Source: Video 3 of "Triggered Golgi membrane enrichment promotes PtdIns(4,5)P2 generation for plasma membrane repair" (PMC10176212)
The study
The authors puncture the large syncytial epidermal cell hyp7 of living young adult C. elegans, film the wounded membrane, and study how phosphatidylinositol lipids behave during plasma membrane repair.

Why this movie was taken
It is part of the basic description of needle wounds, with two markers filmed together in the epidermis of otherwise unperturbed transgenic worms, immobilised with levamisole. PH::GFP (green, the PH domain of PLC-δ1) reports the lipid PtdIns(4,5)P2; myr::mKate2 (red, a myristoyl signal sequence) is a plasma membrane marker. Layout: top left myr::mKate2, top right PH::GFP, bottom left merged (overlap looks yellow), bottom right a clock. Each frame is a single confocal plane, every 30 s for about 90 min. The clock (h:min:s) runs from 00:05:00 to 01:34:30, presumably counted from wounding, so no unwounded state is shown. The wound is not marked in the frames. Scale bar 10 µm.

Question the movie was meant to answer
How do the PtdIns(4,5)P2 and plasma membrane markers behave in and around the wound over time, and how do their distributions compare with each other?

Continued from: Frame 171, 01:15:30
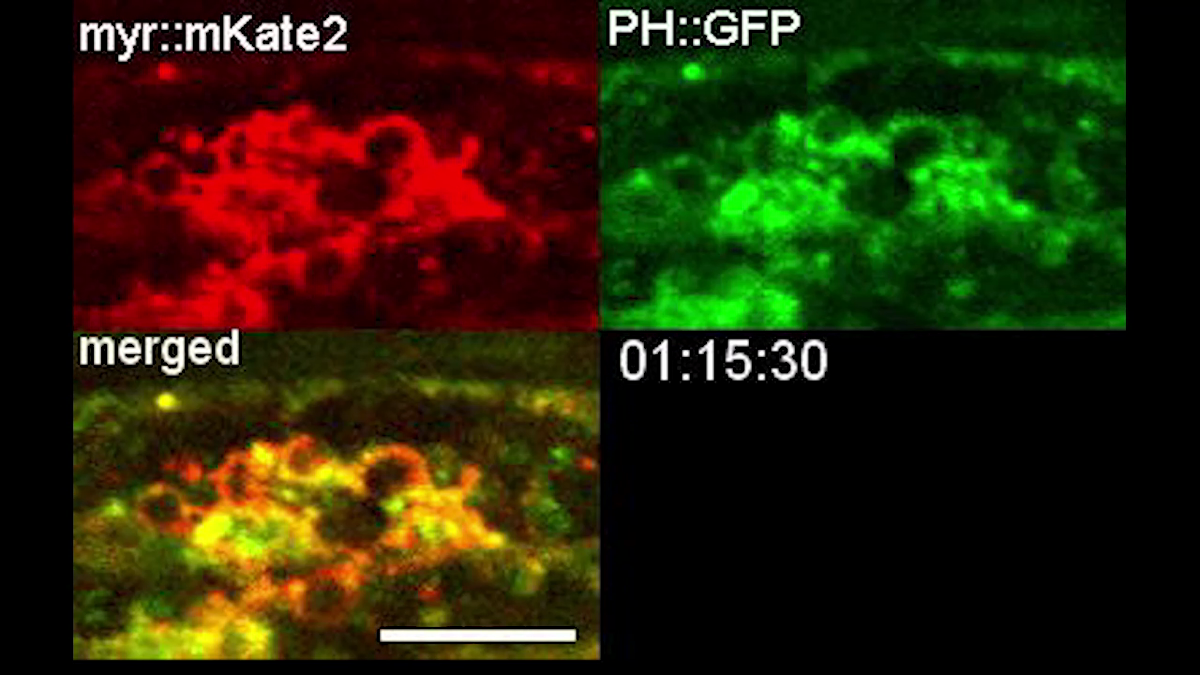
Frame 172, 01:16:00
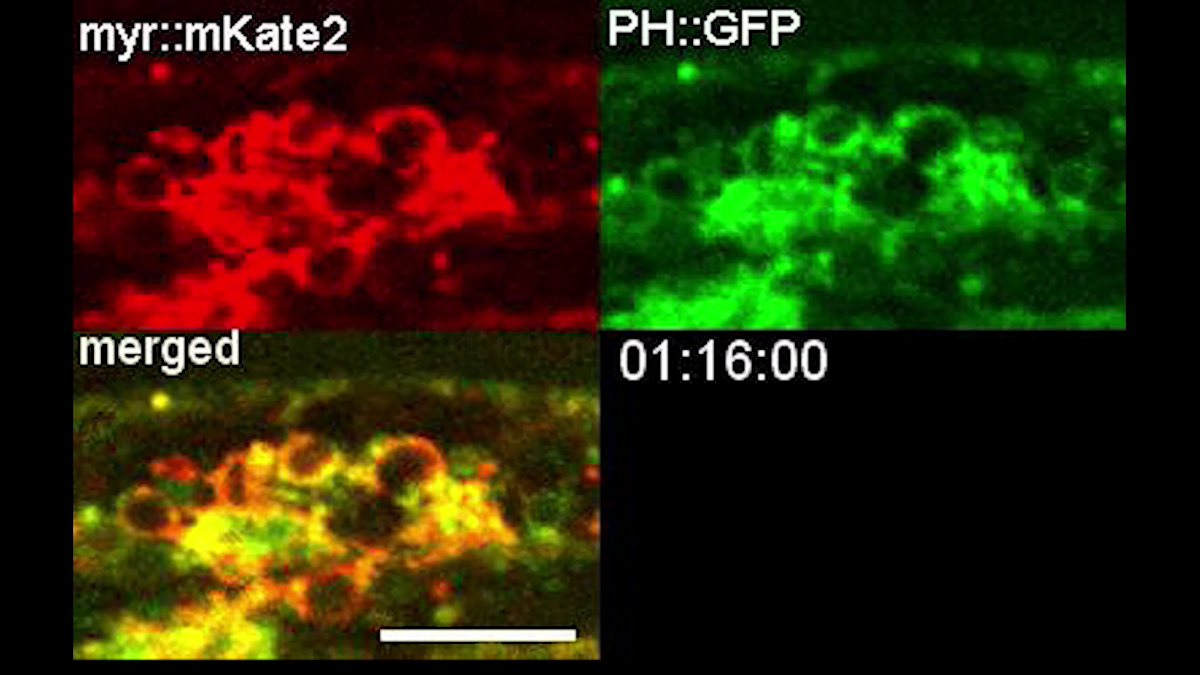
The epidermis probably did little new in these 30 s; more likely the worm moved, stretching the repair membrane along the body and changing the section slightly. Structures on the leading flank and beside the core move apart by nearly 2 µm, and the opposite mesh moves the same way as the core, far faster than the slow remodelling before. A small contraction or relaxation of body-wall muscle could do this despite levamisole. PH::GFP brightens by about a tenth across the wound area at once and outlines sharpen, as a change of plane would also produce.

The new section tests lipid identity. The separate ring on the leading flank has a clearer PH::GFP outline because its lumen looks darker, while its wall is hardly brighter than at any time since 53:30, so it appears to keep its PtdIns(4,5)P2. The smaller compartment beside the core widens along the stretch to just over 3 µm and shows a more continuous PH::GFP wall, though myr::mKate2 still dominates part of it. By contrast, the ring below the hole stays relatively poor in PH::GFP, making a genuine lipid difference there more likely. The core persists, with haze inside, so sealing remains unresolved.

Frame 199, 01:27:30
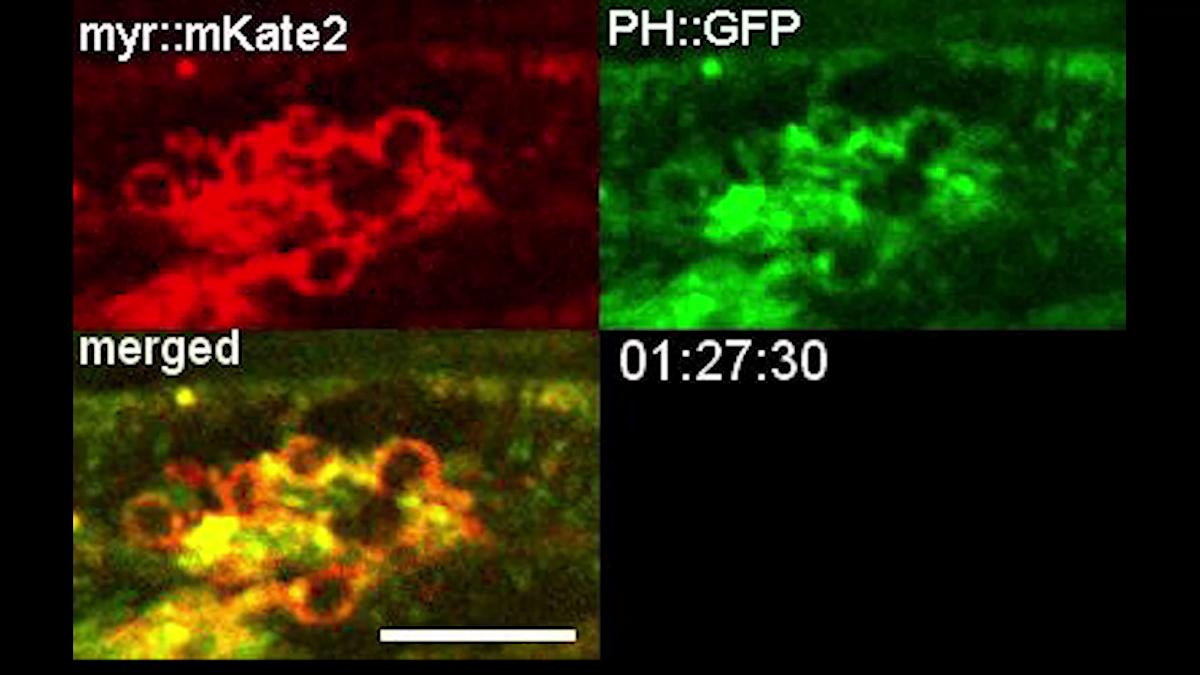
The epidermis keeps its repair membrane but shows no clear closure, while one compartment loses much of its PtdIns(4,5)P2 signal. The smaller compartment beside the core first gains PH::GFP on its wall, peaking around 79 min, then loses about two fifths of it by 87:30, while its myr::mKate2 wall looks unchanged. The separate ring on the leading flank keeps nearly steady PH::GFP over the same time, so neither bleaching nor a general focal drift readily explains the loss. Local lipid turnover is plausible, although a tilt around this one compartment remains possible, and its myr::mKate2 is bright enough that a small fall could be hidden.

Below the hole, the 3 µm ring gains a crisp myr::mKate2 wall and a clear lumen by about 81:30 and holds both to 87:30. Its PH::GFP outline is fainter but steady, which fits a long-lived vacuole or deep fold poor in this lipid rather than lacking it.

The mesh on the opposite flank loses its outer tip mostly by 78 min, a quick change that probably reflects the worm settling back after its movement. The core keeps its width and its haze, and stays open in this plane.

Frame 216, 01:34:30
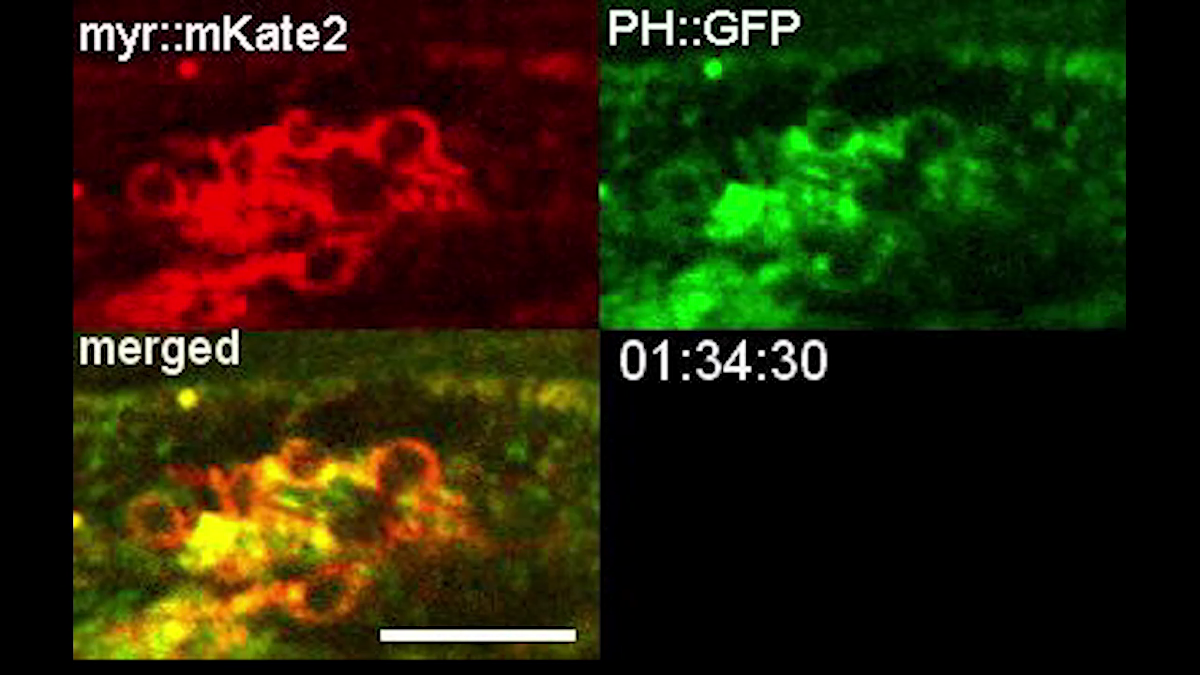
The epidermis ends the movie with its repair membrane still in place and PtdIns(4,5)P2 increasingly uneven across it. On the flank opposite the leading one, PH::GFP falls by about a third from 90 min and becomes a dim, grainy patch. Myr::mKate2 there falls by about a fifth, and its mesh thins and breaks into small loops. Lipid loss, membrane retrieval or a local tilt out of focus could each contribute; the shared decline argues against lipid turnover alone, and PH::GFP also dims away from the wound in the last two minutes. The dense leading-flank patch still looks bright, but its signal is at the display limit, so a modest loss would not show.

The walled compartments last, including the relatively PtdIns(4,5)P2-poor ring below the hole, although its lumen is less crisp. The smaller compartment beside the core keeps a PH::GFP outline at about half its peak, so lipid loss there is incomplete at most.

The core is still about 3 µm across and darker than its surroundings, but its haze has grown: PH::GFP inside now reaches about two fifths of the rim level and myr::mKate2 about half, and its edge is soft on the fading side. That could be membrane across the breach or light from other planes. After nearly 90 min of filming, the core has partly filled without narrowing, and one plane cannot say whether it is sealed.

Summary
The wounded hyp7 syncytium has no internal cell borders, so it must repair a puncture locally. At 00:05 the epidermis had a zone about 13 µm wide where PH::GFP was about a third of its surroundings while myr::mKate2 kept about three quarters, so PtdIns(4,5)P2 signal was lost from membrane that largely remained. PH::GFP refilled the zone by about 13 min without a matching rise in myr::mKate2, leaving a dark core about 3 µm across, the likeliest puncture. PH::GFP formed a ragged collar around the core by 14:30. Myr::mKate2 led on one flank and made a broken ring by about 23 to 25 min. Membrane then built into a mesh and into walled compartments, probably vacuoles or deep folds. After about 45 min the epidermis mostly remodelled this stock, and PH::GFP later weakened on one compartment and, near the end, on one flank. Membrane traffic, lipid synthesis and infolding could all contribute, but none was imaged directly. The core never narrowed, but from about 60 min both markers grew inside it to between two fifths and half of the rim level, so sealing is unresolved.

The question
Both markers accumulate around the wound and stay there for most of the movie, in broadly overlapping but not identical patterns. They differ most at the start, when PH::GFP is lost and regained across a wide zone while myr::mKate2 changes little. PH::GFP also encircles the core earlier (14:30, against 23 to 25 min for myr::mKate2). It is rich in patches near the core, while myr::mKate2 dominates several compartment walls (00:32:30, 00:53:00, 01:15:30). By 01:34:30 PH::GFP is more uneven and has fallen more than myr::mKate2. The movie answers the question partly: accumulation, overlap and the early difference are clear. Later lipid differences are less certain, because this is one worm and one plane, the worm moves, the brightest areas reach the display limit, the markers may bleach differently, and no unwounded state of this worm is shown.

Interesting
1. The epidermis forms long-lived rings about 2.5 to 3 µm across that differ in lipid. The one below the hole, present from about 52 min, carries less PH::GFP for its myr::mKate2 than the separate ring on the leading flank, which keeps steady PH::GFP from about 54 min. The first may be an internalised vacuole that lost PtdIns(4,5)P2. I am moderately sure of the difference, less of its origin. Z-stacks, an extracellular dye and endosomal markers would test this.

2. PtdIns(4,5)P2 signal disappears from membrane well beyond the hole and returns within about 8 min, before most membrane gathers. Another wounded worm from the same study also loses PH::GFP around the hole while a second lipid sensor stays, and laser-wounded hyp7 shows a briefer loss (PMC7043892). I am fairly sure the loss is selective; hydrolysis followed by resynthesis is the likeliest cause but is not shown. Imaging from before wounding, with phospholipase C blocked or PIP5-kinase depleted, would test it.

3. The core fills with haze in the last half hour without narrowing. This could be membrane forming across the breach or light from the thick mass around it, since neighbouring lumens also brightened. My confidence in the rise is high, in its meaning low. Z-stacks with a dye that enters only through an open breach would separate the two.

